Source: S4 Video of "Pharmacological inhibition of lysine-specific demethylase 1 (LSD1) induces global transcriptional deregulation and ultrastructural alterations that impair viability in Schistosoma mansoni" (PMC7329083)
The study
The authors treat the parasitic flatworm Schistosoma mansoni in culture, as juveniles (schistosomula) and as adults, with MC3935, a synthetic inhibitor of lysine-specific demethylase 1 (LSD1), and examine viability, behaviour, structure and gene expression.

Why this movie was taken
It is part of the viability assay on adult worms. Male and female worms were recovered from infected hamsters 42–49 days after infection and cultured as pairs (10 pairs per dish) at 37°C. The caption gives MC3935 for 96 h; the matching experiment in the text used 25 µM, with medium and drug renewed every 24 h. S3 Video is the vehicle (DMSO) control. Single panel, transmitted light, probably the stereomicroscope named in the methods; no fluorescent marker, so colours are those of the worms and the lighting. No clock or scale bar is visible in the frames supplied; frame interval and scale are not stated.

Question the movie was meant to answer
What are the movement, pairing, attachment to the dish, appearance and egg laying of adult worms after 96 h in the inhibitor?

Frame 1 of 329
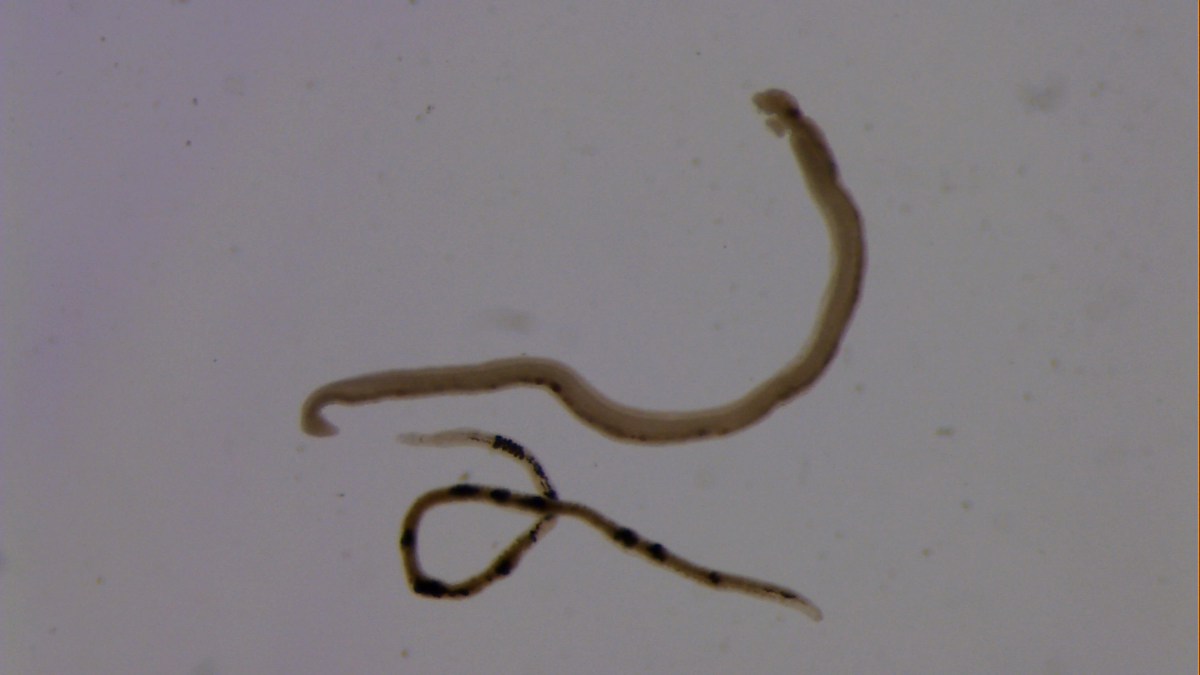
An adult pair of *Schistosoma mansoni* lies separated after 96 h in the LSD1 inhibitor. Normally the stout male folds his body edges into a gynecophoral canal that holds the slender female. His muscle does much of the pair's gripping and moving, his suckers anchor them, and his contact sustains her ovary and vitelline glands, and so egg laying. LSD1 removes methyl groups from histone H3, typically at lysine 4. Blocking it should disturb transcription over days, so this assay asks whether muscle, suckers, tegument and reproduction still work.

Here the male's canal holds no female. His oral and ventral suckers stand out in profile at the head end, suggesting that he lies on his side rather than gripping the dish, though one frame cannot prove detachment. His body is a long open curve with a hooked tail. The female lies beside him, looped across herself, her gut marked by dark clumps that are probably hemozoin from earlier blood meals, with less pigment showing in him. Neither body is visibly broken up, but fine tegument damage would not resolve here. No eggs are evident nearby. Whether the worms are paralysed, sluggish or dead needs later frames, and drug effects need the DMSO control.

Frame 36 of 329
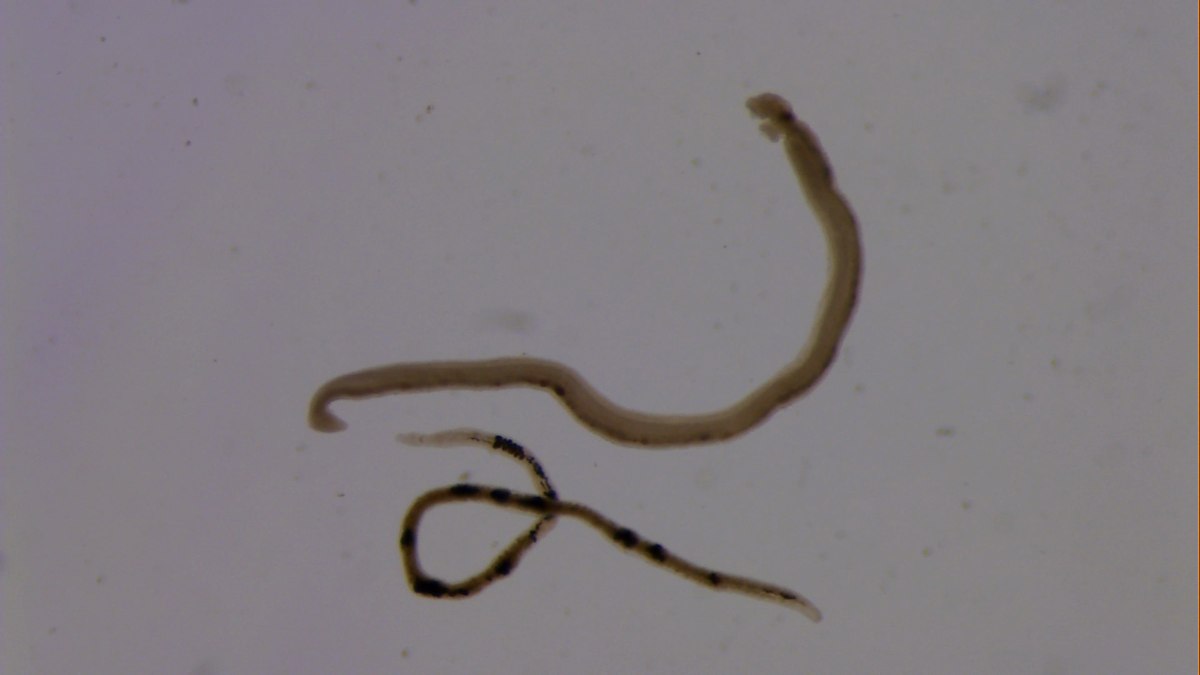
The male's body-wall muscle still works: he opens his long curve slightly and then closes it, without going anywhere. His head first swings outward by nearly half a sucker's width while his hind trunk tips toward the female. Both ends turn back almost together, about a third of the way through. His head then creeps inward and his hind trunk lifts away from her, leaving him a little more closed than at the start. A drifting body would move or turn as a whole, but here the two ends open and close against each other while the female and nearby specks stay put. The reversal also argues against simple elastic recoil. His suckers face the inside of the curve, so closing is a ventral bend of his forebody, probably by ventral longitudinal fibres, and opening is their release or a weak dorsal pull. No wave of contraction passes along him. His suckers stay in profile as the head shifts, which modestly supports the view that they are not anchoring him.

The female shows no contraction: her loop is fixed, and her gut pigment is not being shuffled as gut contractions would do. The pair stays apart and no eggs appear. The frame interval is unknown, so this may be a brief pause rather than paralysis or death.

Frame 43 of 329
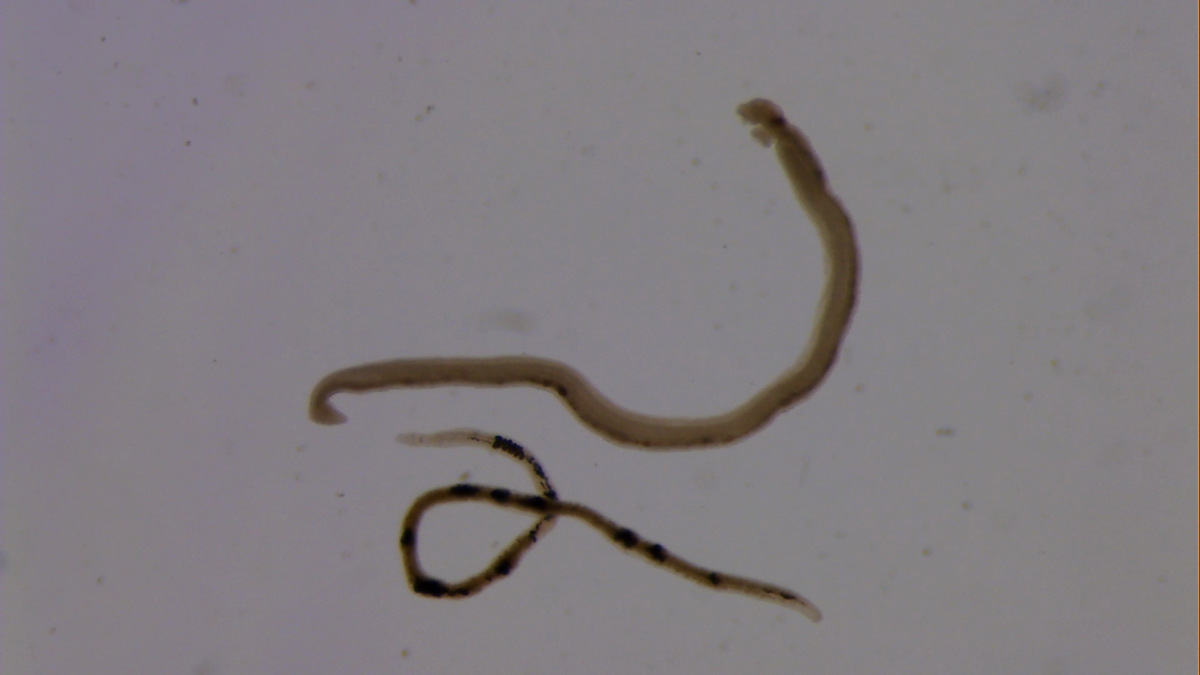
The male goes on closing his curve, and both ends take part. His head end creeps inward by about half a sucker's width while his hind trunk and tail lift away from the female by nearly as much. Two ends drawn inward at once, beside a still female and still specks, are hard to explain by drift. They fit weak, slow contraction of longitudinal fibres on the inner side of his curve, with some release on the female-facing side of his hind trunk. As the ends come in, his mid-trunk slides very slightly the other way, as expected of a body bending without a firm hold on the dish. No wave runs along him, and he neither travels nor reaches for his partner.

His suckers move with the head and show no clear grip-and-release, so nothing here suggests anchoring at the front.

The female shows no contraction, with each pigment clump in place. The worms stay unpaired and no eggs appear.

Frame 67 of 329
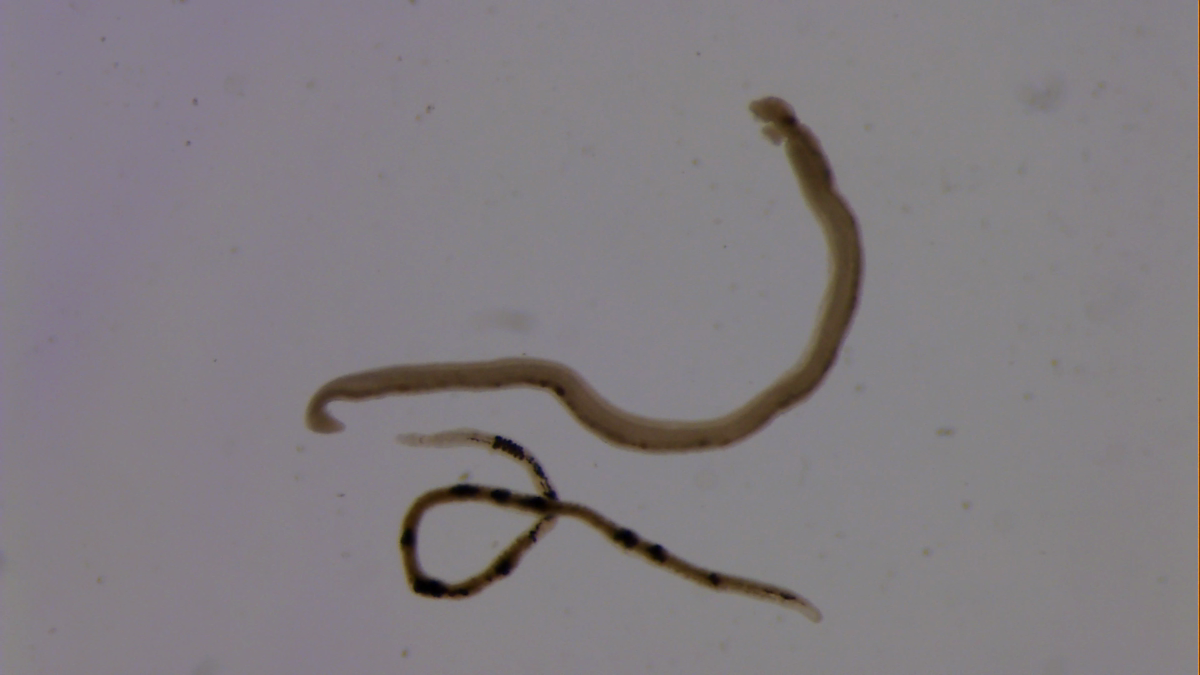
The male finishes closing and opens again, with both ends reversing close together. His head end holds almost still for much of the interval, then swings outward by less than a sucker's width. His hind trunk lifts a little farther from the female, turns back only a few frames after the head's turning point, and tips toward her by as much as the head moves. This is the same opening seen at the start, so simple one-way elastic recoil no longer fits. A repeating body-wall muscle cycle does, probably contraction of inner-side longitudinal fibres followed by their release, perhaps with opposing fibres helping. The near-simultaneous reversal of both ends suggests that some neuromuscular coordination survives, although mechanical coupling through the trunk could contribute. He still produces no travelling wave or locomotion.

His mid-trunk has slid sideways by about a quarter of his width since the start, mostly while his ends were closing, so he is not firmly held.

His suckers are carried along as the head swings, with no sign of gripping. The female shows no contraction, with her gut pigment clumps in place. The worms remain apart and no eggs are evident.

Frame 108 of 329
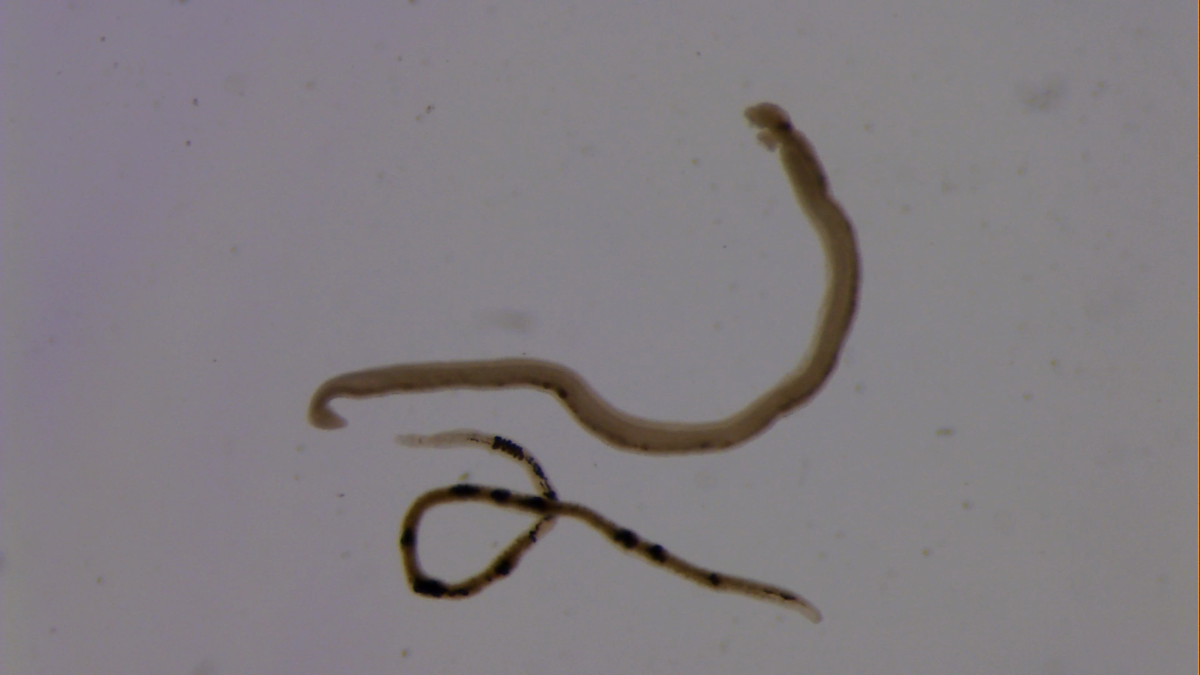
The male completes another full cycle of opening and closing, so his body-wall muscle keeps a slow rhythm. His head end first swings outward while his hind trunk tips toward the female. Both ends turn around within a few frames of each other, about 70 frames after the first opening. The head then creeps inward slightly past where it began this interval, and the hind trunk lifts away from her again. With the female and nearby specks still, a repeated, matched reversal at both ends makes passive recoil or drift unlikely. It fits alternating low-level activity of longitudinal fibres, probably driven by surviving nerve or pacemaker-like muscle activity. Head and tail each swing by less than a sucker's width, and no wave runs along his trunk to move him.

His suckers ride with the head, neither gripping nor probing. The female's loop and gut pigment remain fixed, so she still gives no sign of contraction, and the pair stays apart with no eggs visible. He is alive but barely motile; her viability remains unresolved.

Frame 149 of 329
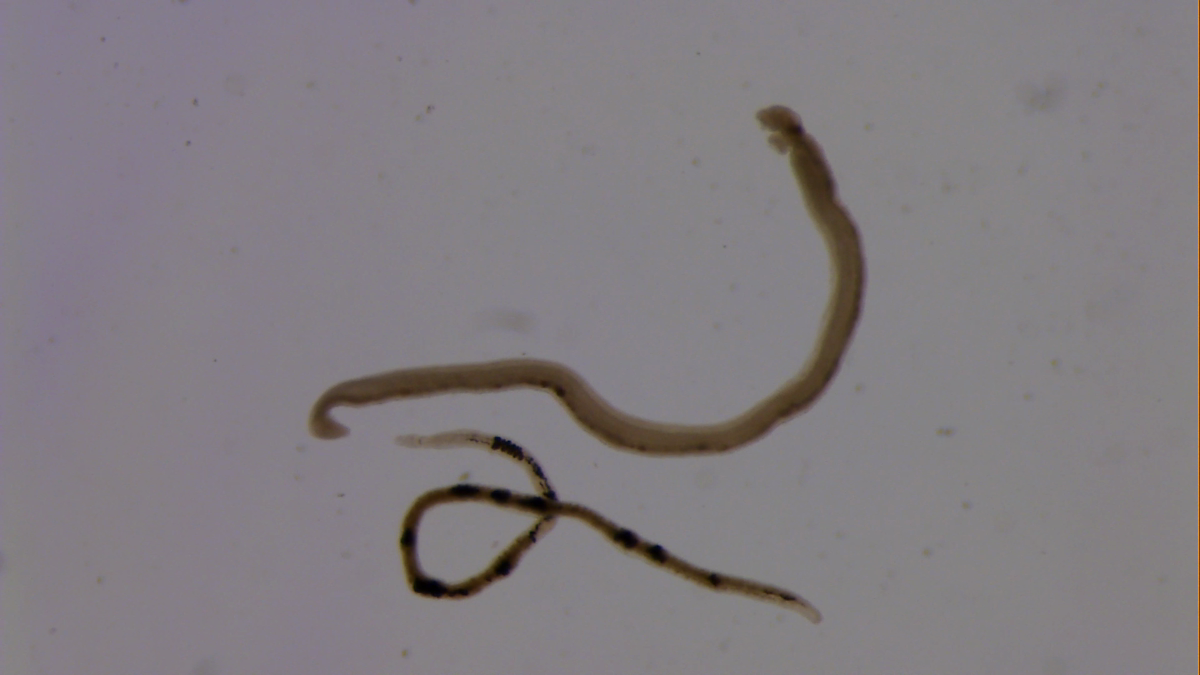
The male reaches the end of his second closing and starts a third opening. His head creeps very slightly inward and his hind trunk lifts a little more, and both then reverse at nearly the same time. The head swings outward by less than a sucker's width while the hind trunk tips toward the female, fastest at the end of the interval. His middle shifts much less, so he is turning his ends about the trunk. Tipping the hind trunk tightens the local bend where it joins the mid-body, which relaxation alone need not do. Fibres along its female-facing side are probably contracting weakly as inner-side fibres of the forebody let go. The same pairing, head outward with hind trunk toward her, has marked every opening so far. That supports coordination along the body, though mechanical coupling could also produce it.

The shift brings his tail nearer the female's pale end, but he shows no sustained approach, embrace or locomotion, and his suckers simply ride with his head. She shows no contraction, her gut pigment is fixed, and no eggs are evident.

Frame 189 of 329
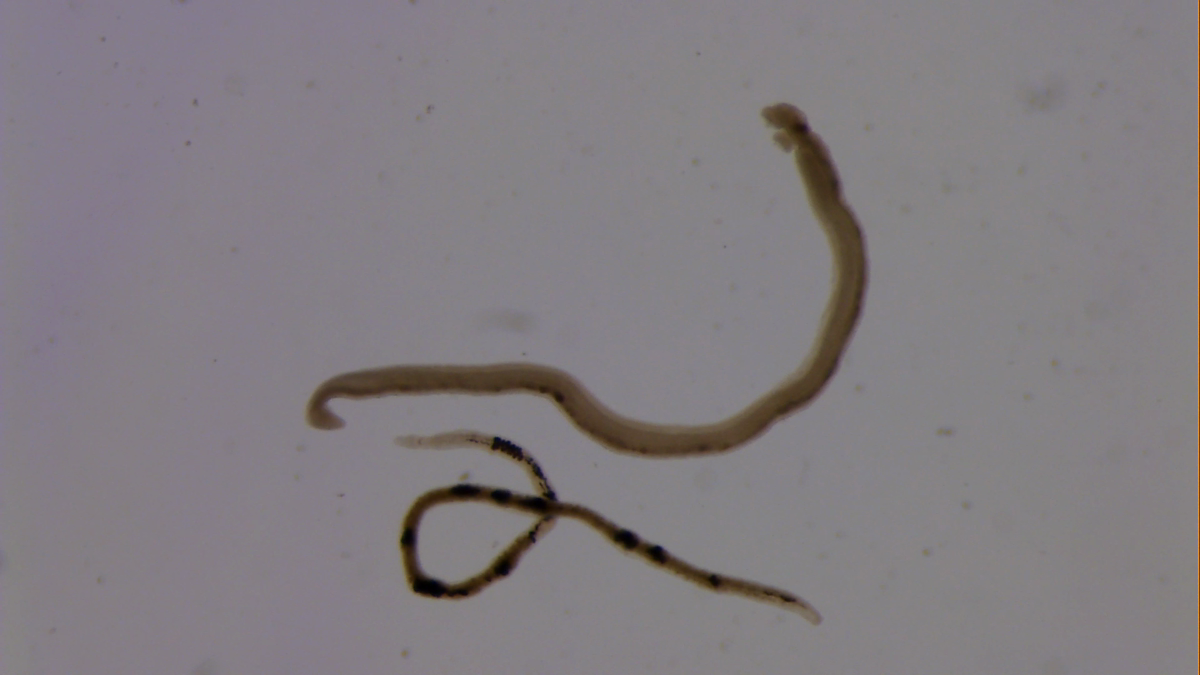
The male completes his third opening and closes again, keeping his slow rhythm without moving away. His head swings outward early in the interval as his hind trunk finishes tipping toward the female, and the two ends reach their limits together, again about 70 frames after the previous opening. Both then return: the head creeps inward and the hind trunk lifts away from her, opening its bend with the mid-body. Fibres on the female-facing side are probably letting go there while inner-side forebody fibres shorten. Three openings at a regular interval, in a trunk that moves little, point to living muscle rather than recoil or currents.

Near the end his head starts outward again while his hind trunk still lifts slightly, so the head turns some frames before the tail this time. The ends are therefore linked but not locked together, which weakens rigid mechanical coupling as the only explanation.

Moving away also argues that the previous tilt was not an approach to his partner. His suckers show no grip. She shows no contraction, her gut pigment is fixed, and no eggs are evident.

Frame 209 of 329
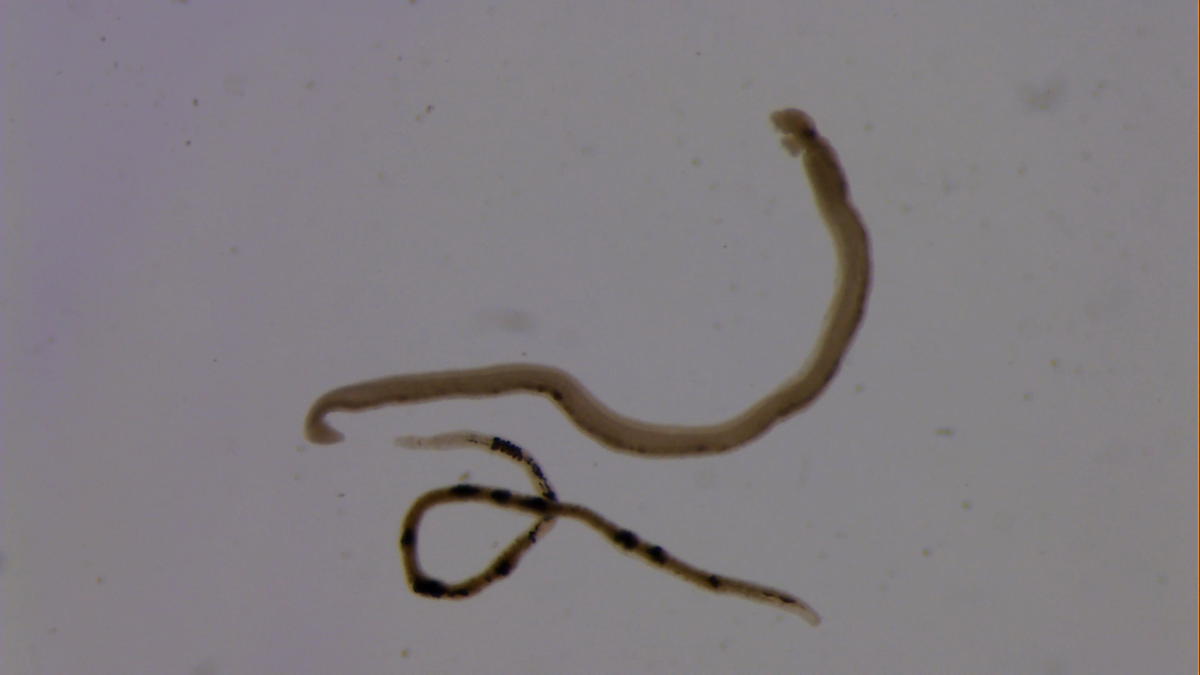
The male bends his hind body toward the female again, so the fibres that let go in the last interval are probably contracting once more. The hind trunk barely moves at first, then tips steadily, pivoting at its junction with the nearly fixed mid-body, where the bend sharpens. His tail hook keeps its shape and is simply carried along, placing the active muscle at that junction rather than in the tail. Bending, release and renewed bending at one site are hard to explain by drift or settling, with the female and specks still, and support a living, slow muscle cycle.

His head meanwhile swings slightly outward, the pairing seen in the earlier tilt. Some coupling between the ends, nervous or mechanical, therefore remains possible, though the previous interval shows it is not fixed.

His tail comes level with the female's pale end without touching it, and she gives no response; her loop and gut pigment stay fixed. He neither travels nor grips, and no eggs are evident.

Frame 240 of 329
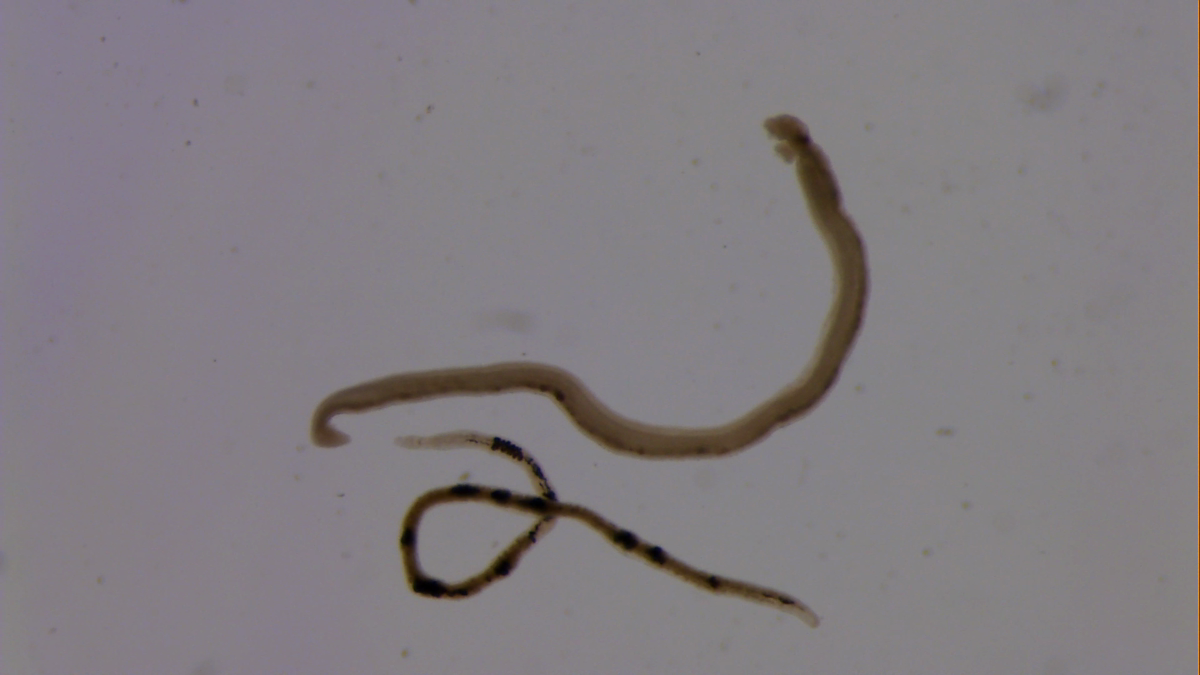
The male reaches the limit of his fourth opening and begins to close. His head swings outward, turns and creeps inward past its starting point, and his hind trunk tips a little farther toward the female, turns back a few frames after the head and starts to lift. The timing again follows the earlier openings by about 70 frames, so a slow rhythm persists without building into a travelling wave or locomotion.

His forebody becomes about a tenth shorter at the outermost point and lengthens again as the head returns. Shortening during the outward swing suggests that longitudinal fibres, probably on the dorsal side away from the suckers, are pulling actively, rather than the ventral side merely relaxing. His tail hook is also drawn slightly toward mid-body along the trunk's axis. Fibres on both sides of the hind trunk may be shortening a little, though a small out-of-plane tilt could look similar.

He remains unpaired, and his suckers still ride passively with the head. The female's loop and gut pigment have not moved, so she still shows no contraction, and no eggs are evident.

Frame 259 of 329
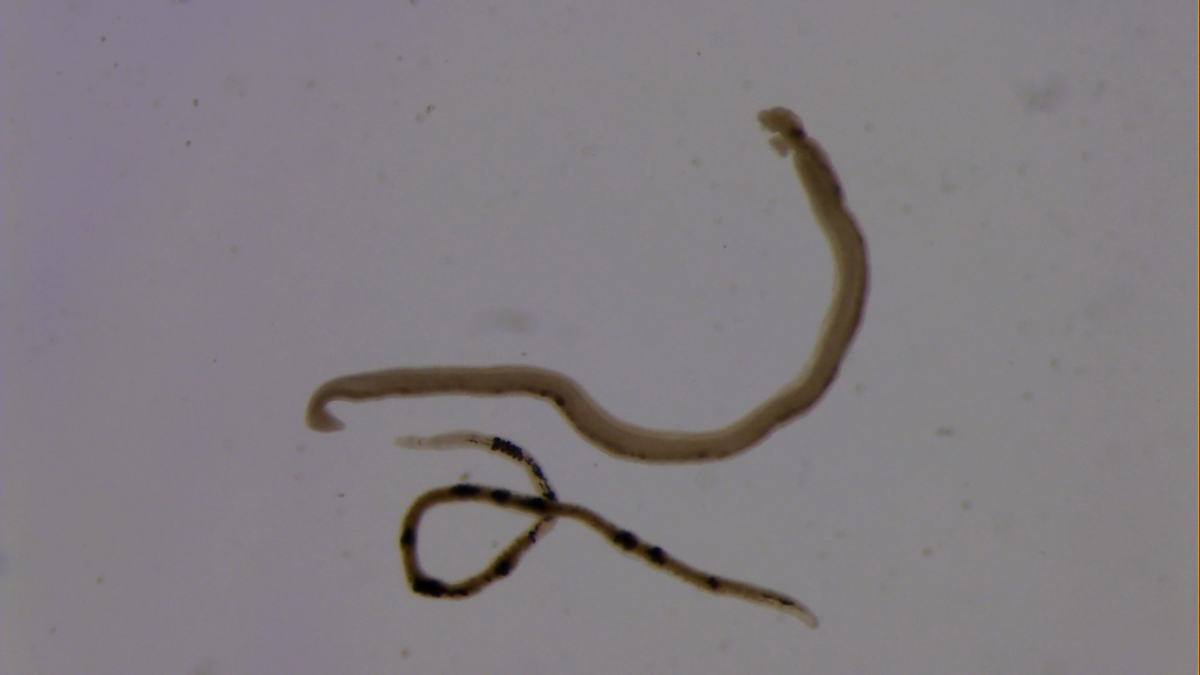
The male closes after his fourth opening. His hind trunk lifts steadily away from the female, slowing toward the end, and the bend where it joins mid-body opens. The tail hook is carried along with its shape unchanged, so fibres on the female-facing side of that junction are probably releasing, perhaps with weak contraction opposite. A fourth release at one site, on the same slow schedule, strengthens the case for a living muscle cycle. The tail tip also moves slightly outward, undoing its earlier inward displacement.

His head creeps a little farther inward, then turns slightly outward near the end. Meanwhile his forebody lengthens by about a tenth and pushes the head forward along its own axis, probably as longitudinal fibres release and circular fibres squeeze. As before, closing pairs an inward head with a lifting hind trunk, which suggests coordination between the ends, nervous or mechanical. His mid-trunk slides a little farther sideways as they close, so the push of bending seems to shift an unanchored body.

He neither travels nor grips, and his tail retreats slightly from his partner. She shows no contraction, her loop and gut pigment are fixed, and no eggs are evident.

